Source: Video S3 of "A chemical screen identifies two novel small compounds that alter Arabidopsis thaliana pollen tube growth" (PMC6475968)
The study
The authors test small compounds from a chemical library, plus a known inhibitor of galactolipid synthesis (galvestine-1), on Arabidopsis thaliana pollen grown in liquid medium, and examine germination, tube growth, cell wall, reactive oxygen species and actin.

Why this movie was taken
It belongs to a set following actin in living pollen tubes with and without compounds. The pollen carries pLAT52::lifeact-mEGFP, which labels actin filaments (green). This pollen was treated for 6 h with Disruptol-B, a synthetic library compound whose target is unknown; the paper's selected dose is 20 µM, with 0.3% DMSO. A companion movie shows untreated pollen tubes after 6 h of growth. Single panel, inverted confocal microscope; one frame about every 3 s (2.915 s in the methods) for 5 min. The frames carry no clock or scale bar, and the movie file repeats frames (612 frames, about 104 distinct).

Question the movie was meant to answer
How are the actin filaments arranged in the treated pollen tube, and how do they and the tube's shape and length behave over 5 min?

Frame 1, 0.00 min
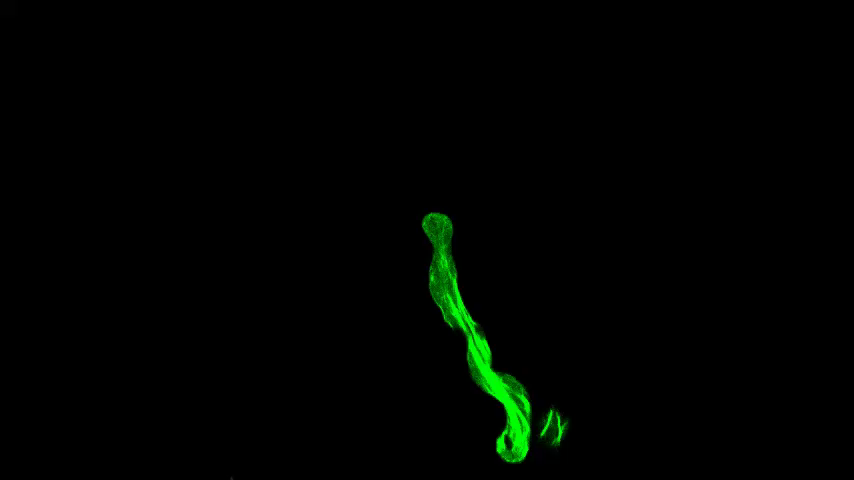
A pollen tube is a single cell that elongates only at its tip. Normally, myosins carry secretory vesicles along actin cables in the shank, and short, fast-turning filaments near the apex help direct those vesicles. In Arabidopsis these filaments grow from the apical membrane and form one apical structure, its cortical bundles acting as tracks (PMC7744591), rather than the separate fringe often drawn for pollen tubes. At the apex, exocytosis supplies membrane and pectin to a soft wall that yields under turgor. Lifeact-mEGFP binds F-actin, so this movie tests whether that layout, and growth itself, persist after 6 h in Disruptol-B.

This tube winds, strongly alternates bulges and narrow necks, and ends in a swollen dome, which I take to be the apex. The untreated companion tube is also wavy, so waviness alone is not a drug effect; the swollen dome is the clearer difference. The shank holds abundant F-actin in thick, roughly lengthwise bundles that follow the bends and crowd together at the narrow stretches. Toward the dome the cables thin out, leaving mostly diffuse signal with faint strands and no distinct fringe or bright cap; that haze could be unbound reporter or filaments too fine to resolve. Wall expansion may have drifted as the tube grew, perhaps because vesicle delivery was poorly focused, although a wall defect could look the same. At the rounded opposite end, F-actin curls around a dark space that excludes the reporter, either a vacuole or a gap inside a hook. The cabled patch beside it is probably another part of this tube, or a neighbouring one. One frame cannot show whether the tip is still growing.

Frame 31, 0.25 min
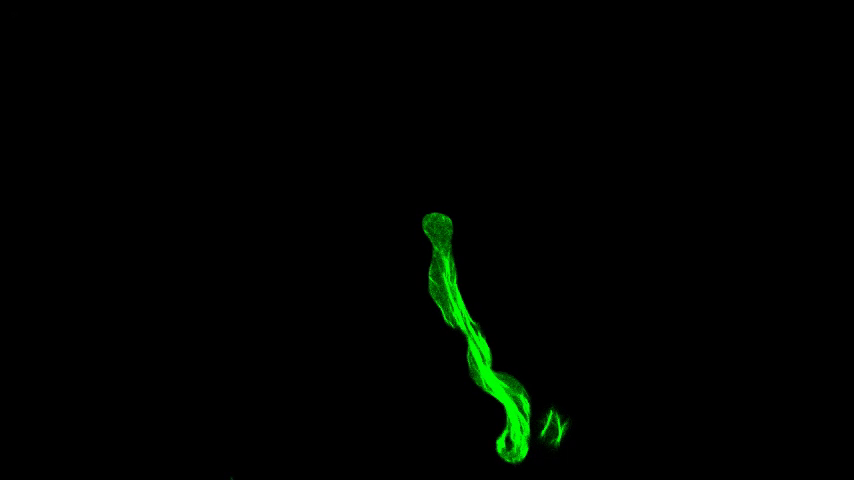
The actin in this treated tube is still being rearranged: within 15 s, cables behind the neck of the swollen tip consolidate. At first the subapical bulge holds diffuse signal and short, broken strands. Over successive scans, lengthwise strands brighten and join along one flank, forming a nearly continuous cable that reaches the neck, while the opposite half of the bulge dims and a fine oblique filament becomes clear at its cortex.

Existing filaments probably gathered sideways and zippered together, through crosslinkers such as villins or fimbrins and drag from myosin-driven streaming, though new polymerisation could contribute. Cables could also have shifted into the optical section; the unchanged tube outline argues against a general focus drift.

The thick bundles in the older shank largely hold their positions. The dome still lacks a distinct fringe and has not visibly advanced or widened, but 15 s is too short to call growth arrested.

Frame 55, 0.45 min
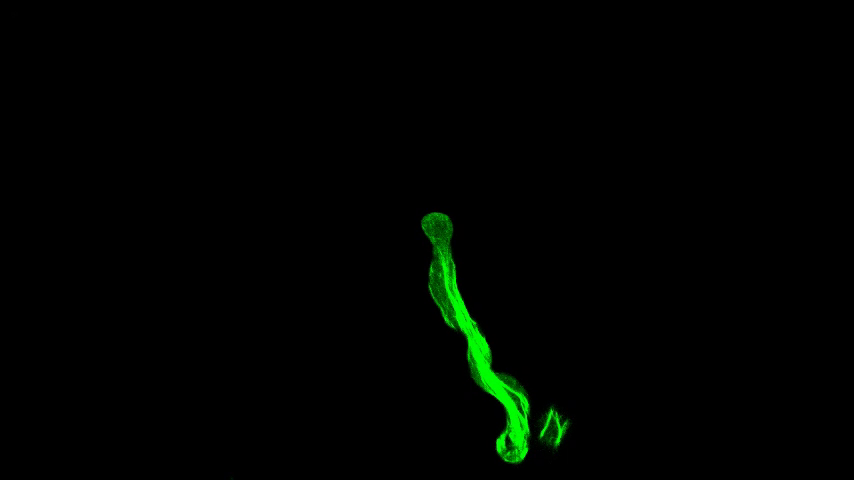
The older shank is remodelling its actin too, not just the region behind the tip. In the outer bulge of the last bend, a bundle along the flank starts out largely separate from the main cable. A faint strand then bridges the two and sharpens over about 12 s into a continuous arched cable. It strengthens along its length rather than visibly extending from one end, which favours sparse filaments being gathered and crosslinked, perhaps under myosin-driven drag, over one new cable polymerising across the gap. Movement into the optical section remains possible.

Behind the neck, the lengthwise strands draw closer into a denser cable, while the fine oblique cortical filament fades within about 6 s, through severing, absorption into a bundle or loss from focus. Disruptol-B has therefore not frozen actin in this tube: bundles persist while their connections change.

The dome remains diffuse, without a resolved fringe or measurable advance, so this remodelling is not accompanied by detectable growth so far.

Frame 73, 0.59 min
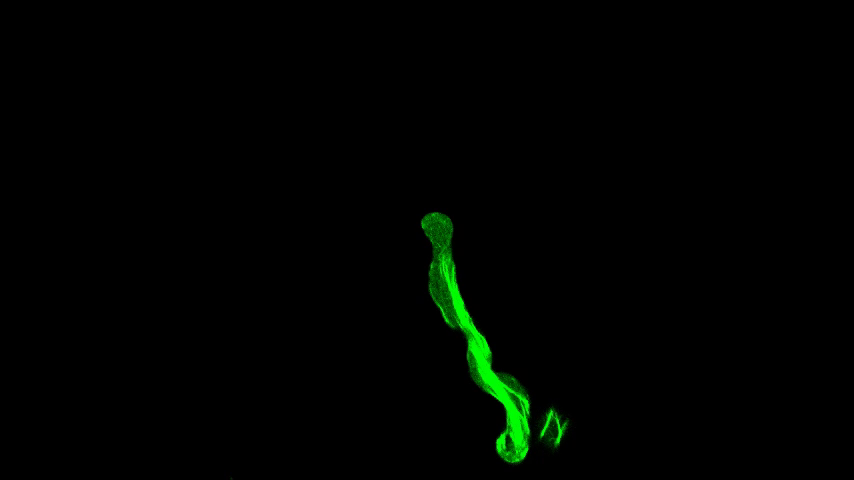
The cable network keeps changing its bundling without changing its overall layout. Just behind the neck, the dense cable that had been consolidating loosens over about 9 s: its front end becomes two or three thinner, nearly parallel strands, and little but diffuse signal and faint filaments remains in the neck itself. Further back, the same cable compacts against one flank and narrows where the tube pinches, then parts into a main bundle and a flank strand in the next bulge. Gathering behind the neck was therefore reversible. Sliding and unzipping of filaments, probably under myosin-driven drag, would explain such a quick change, though severing, or strands tilting out of the optical section, could contribute.

The arched cable in the last bend persists, so that connection is more than a momentary crossing. The dome still shows no resolved fringe, and its outline has not detectably advanced: actin turnover or sliding continues in the shank without visible tip growth.

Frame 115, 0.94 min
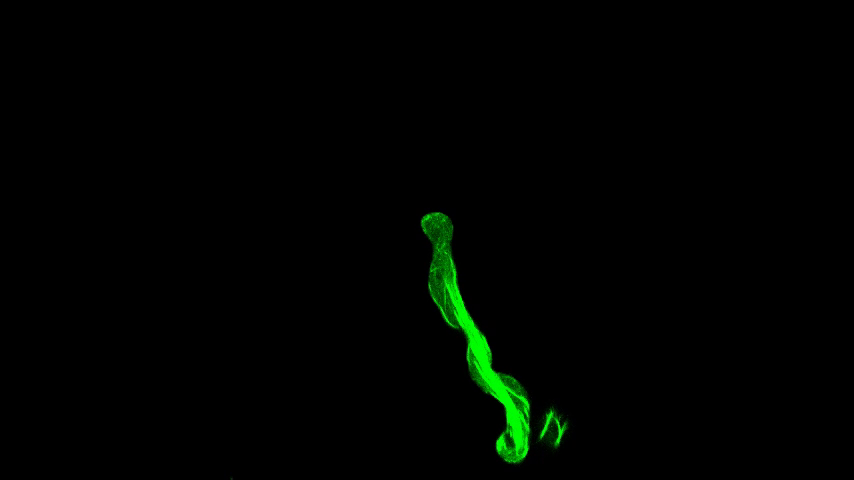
The cable behind the neck first regathers, then loses its front end, so bundling and dispersal here look like a repeating cycle. Over about 6 s its separated strands draw back into a narrow cable reaching the neck, which lasts several scans. Between about 0.83 and 0.94 min it frays: the bright front falls back to mid-bulge, leaving a thin strand along the flank, a fine lengthwise filament across the formerly dim half of the bulge, and short, crossing fragments in the neck and near the opposite cortex.

Loss over much of the bulge's length in a few seconds is probably too fast for subunit loss from filament ends alone. Severing, perhaps by ADF/cofilin, combined with sideways peeling by myosin-driven flow, fits better, though the front could have tilted out of focus.

The strand along the opposite cortex persists, as do the older shank bundles, so stability differs locally. The dome shows faint peripheral specks but no resolved fringe, and its outline has not advanced detectably in nearly a minute.

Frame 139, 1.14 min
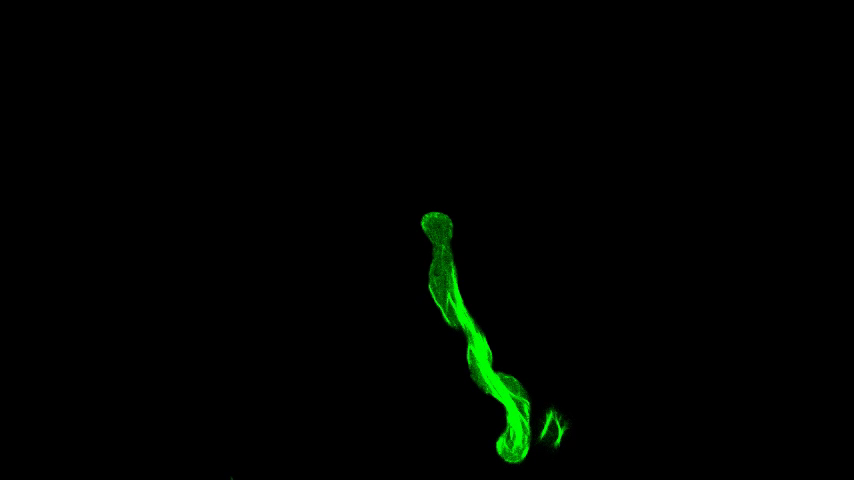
The front of the bulge is losing filaments while the cables at its edges persist, so actin is becoming partitioned between two cortical tracks. A single bent filament briefly spans from the neck to the far cortex at about 1.0 min, but is gone one scan later; severing, or a whip-like swing out of the optical section, would explain so short a life. The cable along the near flank compacts against the cortex, while an inner strand peels away. The fine lengthwise filament shortens from its front and by 1.14 min meets that strand at a point, forming a narrow fork. Sideways motion and crosslinking probably made this junction, though a crossing in projection would look similar.

The strand on the opposite cortex stays in place throughout, perhaps because it is better crosslinked or anchored. At the tube's rounded opposite end, the dark space shrinks from about 1.0 min as signal moves into it, while the outline there holds. That favours an organelle or vacuole shifting inside the cell over a gap within a hook. In the dome, specks stay at the apical periphery, slightly brighter on one shoulder, while the interior looks smoother. They could be short cortical filaments or actin patches, but they form no resolved fringe. That shoulder's edge has crept outward by at most about 3% of the dome's width, too little to call growth.

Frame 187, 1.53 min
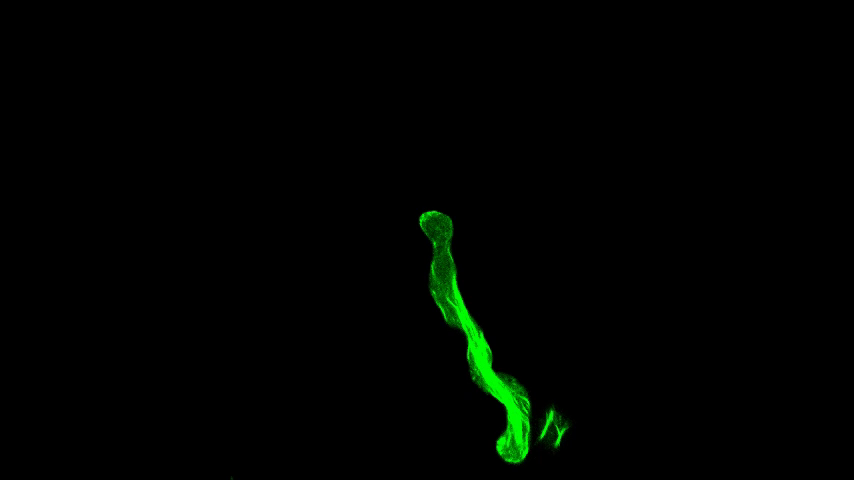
The tube's actin shifts toward the cortex near the tip, and the dome starts to expand on one shoulder. The narrow fork disappears by 1.20 min, so it was a brief contact or crossing. Its inner strand stays rooted in the near-flank cable, curling into a hook at 1.34-1.40 min and then swinging inward; a free end dragged by myosin-driven streaming would behave this way. The opposite cortical strand thins and breaks up from about 1.40 min, while new segments appear ahead of it and along both sides of the neck. Its stability was therefore only temporary. In the last bend the arched cable has also given way to short oblique strands, and by 1.20 min the dark space at the rounded end is filled.

By 1.53 min F-actin signal along the apical cortex of one shoulder is about one and a half times that of the opposite shoulder. The outline bulges outward there by nearly a tenth of the dome's width, while the opposite shoulder and the older shank hold still. Local wall yielding fed by secretion could explain this; a small tilt of the tip is less likely, because the other shoulder does not recede. No distinct fringe is resolved.

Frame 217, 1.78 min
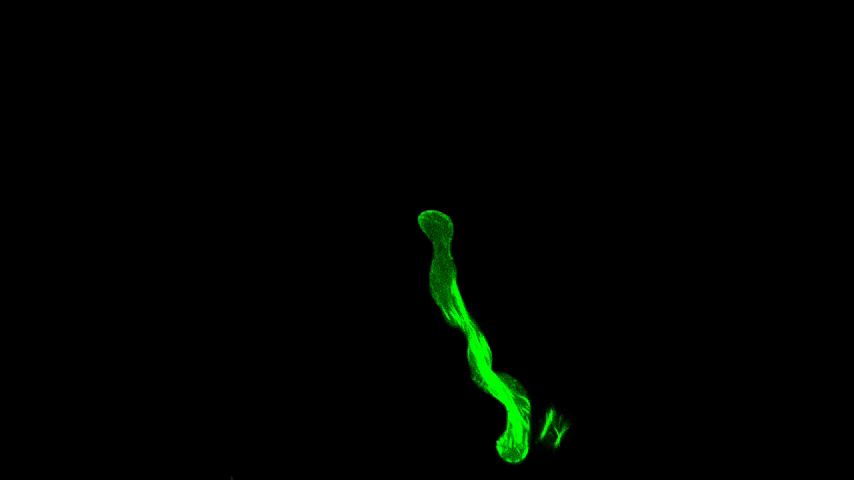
The tube keeps clearing filaments from the zone behind its tip while apical cortical F-actin persists. By 1.78 min the segments along both sides of the neck and most of the opposite cortex have faded, and the near-flank cable's front has drawn back slightly, leaving the front of the bulge nearly smooth. At its base, the hooked strand swings across toward the opposite flank by about 1.58-1.66 min, then gives way to several near-parallel strands converging on the pinch. Severing up front plus sideways sliding and bundling behind would fit; filaments leaving the optical section could add to the loss.

In the dome, the cortical signal first concentrates on the expanding shoulder, then spreads more evenly over the apex. The outline has edged slightly further out there while the older shank stays put. That modestly favours slow, off-axis wall expansion over a passing tilt, so growth may not be fully arrested. This rim is cortical, and no subapical fringe is resolved. Oblique strands in the last bend persist.

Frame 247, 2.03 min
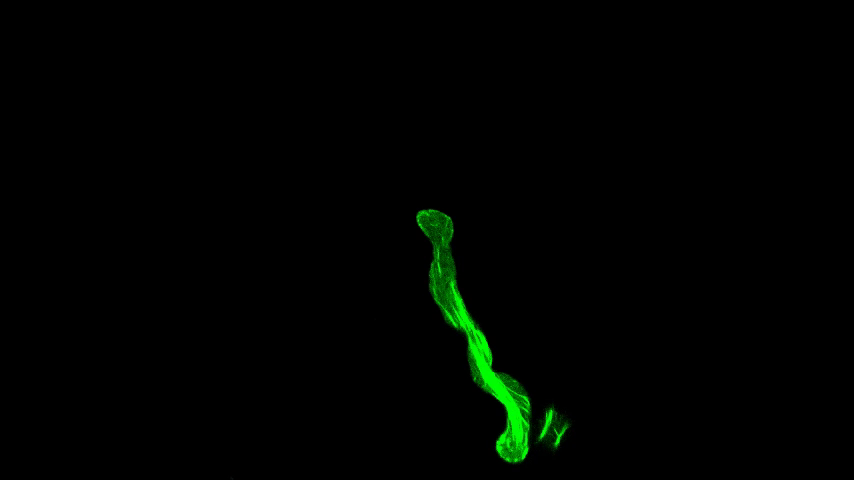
The tube repopulates the cleared zone behind its tip, so that clearing was also reversible. A thin lengthwise strand appears in the neck by 1.86 min, separate from the near-flank cable, so it is not simply that cable regrowing forward. Its rear end reaches farther into the bulge over successive scans, and by 2.03 min it looks like two aligned segments. Polymerisation, annealing or rearward sliding in the cytoplasmic stream could do this; a filament tilting into the optical section could too.

At the bulge's base, the opposite-flank strands gather and extend forward along the cortex, re-establishing that track. The near-flank cable meanwhile loosens into finer strands that continue through the pinch.

In the dome, the cortical rim becomes patchier, and by 1.99-2.03 min short strands, including a small arc, appear in the interior. They are too sparse to count as a subapical fringe. The shoulder advances by about a fifteenth of the dome's width in 15 s, while the opposite shoulder and the shank hold still. Steady outward movement over more than half a minute makes off-axis wall expansion the likely reading: the tube is growing.

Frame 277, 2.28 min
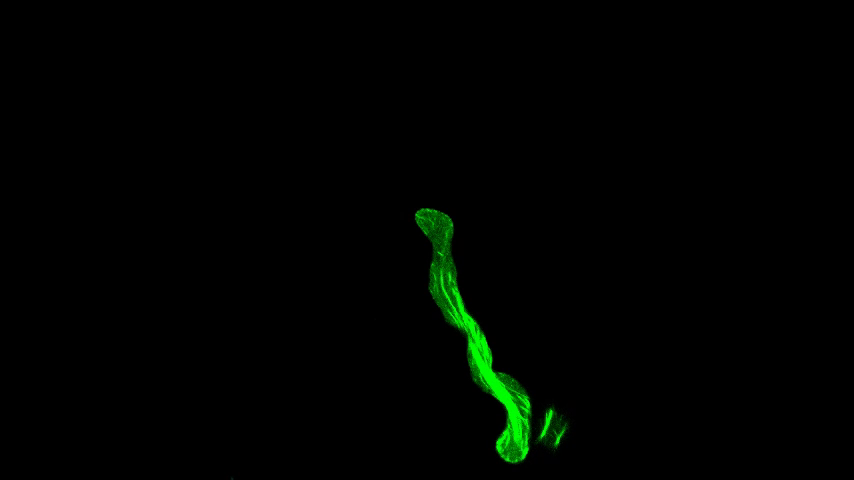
The tube rebuilds a long axial track through the bulge behind its tip, reconnecting a zone it had cleared earlier. The neck strand first shrinks to a short piece at the front of the bulge. Between 2.15 and 2.19 min a continuous strand appears from that spot to the pinch, then persists and sharpens. Because it appears along its length within one scan, linking of the leftover piece to a filament from the base, or a strand peeling off the near-flank cable, fits better than one end polymerising across; movement into focus is also possible.

The near-flank cable extends farther forward by 2.19 min, then its front breaks into segments, probably by severing. A short filament in the neck turns from oblique to more crosswise by 2.28 min, as a loosely held fragment might in streaming cytoplasm.

The dome's shoulder edges outward again while the shank holds still, strengthening the case for very slow off-axis growth. Sparse oblique strands reappear inside the dome, but no subapical fringe forms.

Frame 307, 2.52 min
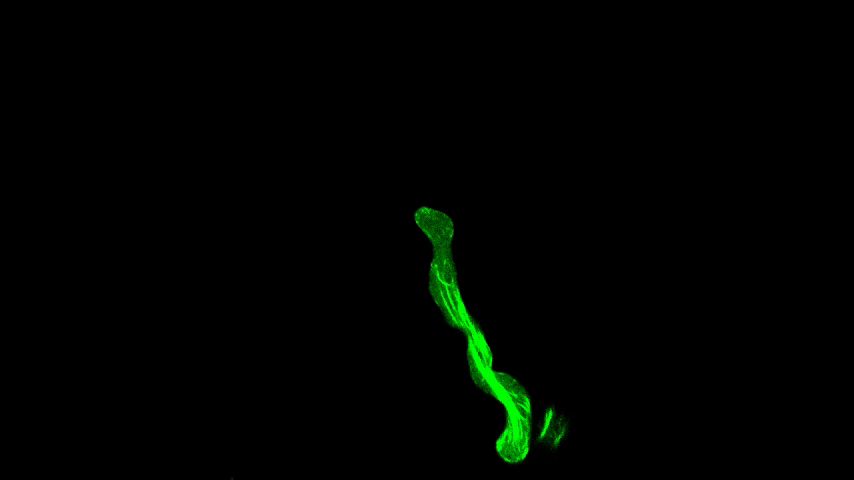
The tube breaks its long axial track and bends the front pieces into a loop, showing that its filaments are under mechanical load as well as turning over. The track spans the bulge until about 2.40 min, while the near-flank cable's front frays into a small hook. By 2.44 min two strands converge in a V there, becoming a curved Y at 2.48 min and a single J-shaped strand at 2.52 min, which sweeps from the opposite flank toward the near-flank cable. Severing followed by myosin-driven pushing or dragging of partly anchored filaments would explain such tight bends within seconds; different filaments entering focus could mimic part of the sequence. The rear of the axial track survives among several parallel strands.

The neck clears again, and the dome loses its interior strands. Its cortical F-actin brightens on the shoulder, which moves outward again and looks slightly more pointed while the shank holds still. Slow, off-axis growth now looks likely, still without a resolved fringe.

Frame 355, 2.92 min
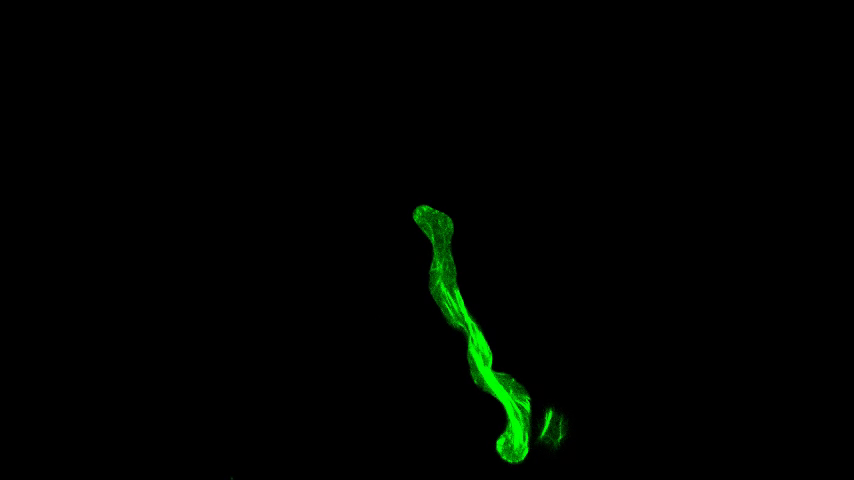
The tube gathers its front filaments into one cable aimed at the neck, then takes it apart within about 25 s. The J-shaped strand straightens by 2.59 min, joins the near-flank cable by 2.66 min and thickens. Its front end hooks, splays into several branches at 2.72 min, then narrows to a small fork. Zippering by crosslinkers, with myosin-driven drag pulling loose ends about, would explain this. By 2.92 min the joined section has gone, leaving crosswise fragments near the neck and separate bundles ending mid-bulge. Severing fits the fragments, though tilting out of focus may contribute.

In the dome, a thin cortical strand comes and goes below the expanding shoulder; by 2.92 min it runs toward the neck. It could guide vesicles to that side, but no vesicles are labelled here. The shoulder moves outward again by a small fraction of the tube's width while the shank holds still, so slow, off-axis growth continues without a resolved fringe.

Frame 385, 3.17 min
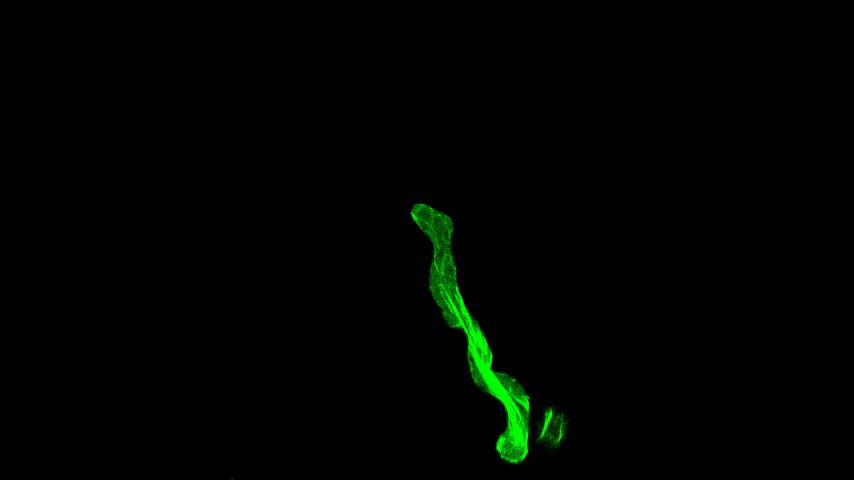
The tube rebuilds fine F-actin tracks through its neck and into its dome as the expanding shoulder speeds up. The crosswise fragments behind the neck disperse by 2.96-3.04 min. A straight strand then forms along the neck flank below the shoulder, is brightest at about 3.07 min and continues into a fine filament running lengthwise through the dome. By 3.17 min it has thinned and split among several strands, and filaments arch across the dome around darker, rounded spaces. Alignment and joining of fragments, then unzipping, could explain this, with some new polymerisation. The spaces may be organelles or small vacuoles that exclude the reporter and push filaments aside, or simply gaps in a sparse mesh.

This is the richest filament array seen in the dome so far, but it is an open net, not a dense subapical fringe. Cortical F-actin concentrates at the shoulder's point, which sharpens and advances by about a tenth of the dome's width, nearly all after 3.02 min. That is at least twice the average pace of the previous half minute. The new tracks may have improved vesicle supply, but the two changes come too close together to order. The bulge's rear bundles persist, still converging on the pinch.

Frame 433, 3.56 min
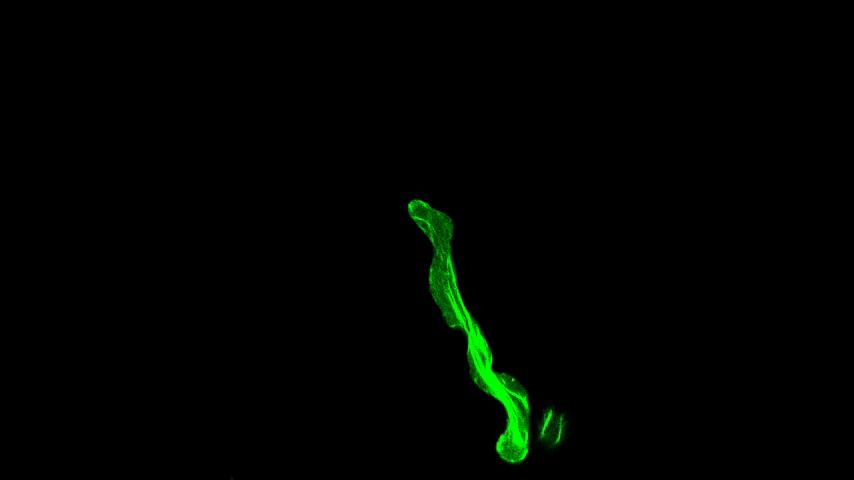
The tube now grows visibly from a narrower new tip, at its fastest pace so far: the pointed shoulder rounds into a short finger and advances about a fifth of a tube width in 23 s, while the rest of the dome and the shank hold still. What I called the shoulder is therefore the working apex, and the swollen dome has become its flank. Probably wall yielding and secretion have refocused to one side, giving the tube another bend.

The open net in the dome breaks up by about 3.37 min. Its filaments gather on the growing side, and by 3.50 min one arched strand links the new tip's flank to the neck, then bows inward by 3.56 min. The rest of the dome becomes smooth. Behind the neck, a crosswise filament appears by 3.27 min, then fades as the flank cable extends forward, bright up to the neck by 3.56 min. Polymerisation, sliding and bundling could all contribute. These tracks could carry vesicles toward the tip, though none are labelled. At the new apex, cortical F-actin thickens from a rim into a cup that wraps the front and both flanks of the finger around a darker core. This resembles the bright apical cap of the untreated companion tube more than anything earlier in this one. It also fits the apical actin structure known in Arabidopsis (PMC7744591), though no separate subapical fringe is resolved.

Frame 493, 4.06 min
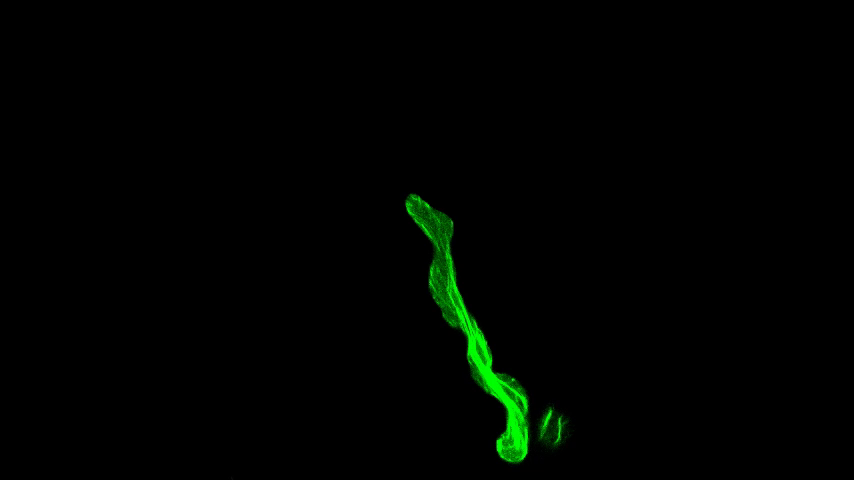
The tube keeps elongating from its new tip, now backed by lengthwise actin. After a pause of about 6 s, the finger advances by roughly another quarter of its width by 4.06 min, while the old dome's outer corner and the shank hold still, so this is sustained, localised growth. Its outline stays narrow, which suggests that wall yielding remains confined to the new apex. Its course swings by about 15 degrees back toward the tube's overall axis, so the yielding site is already shifting within that apex.

The arched strand inside the finger breaks up by about 3.73 min, and straighter strands replace it along the flanks, converging through the neck by 4.06 min. Realignment of fragments by streaming, plus some polymerisation, would explain this. The cup of cortical F-actin still marks the apex, without a separate subapical fringe.

Behind the neck, separate bundles draw together into a tighter flank cable by 3.98 min, while fine oblique strands reappear across the bulge. In the last bend, an arched bundle has re-formed since the earlier one dispersed, and it loosens into near-parallel strands by 4.06 min. Mid-shank bundles part around a wider gap, so even the older cables keep exchanging partners.

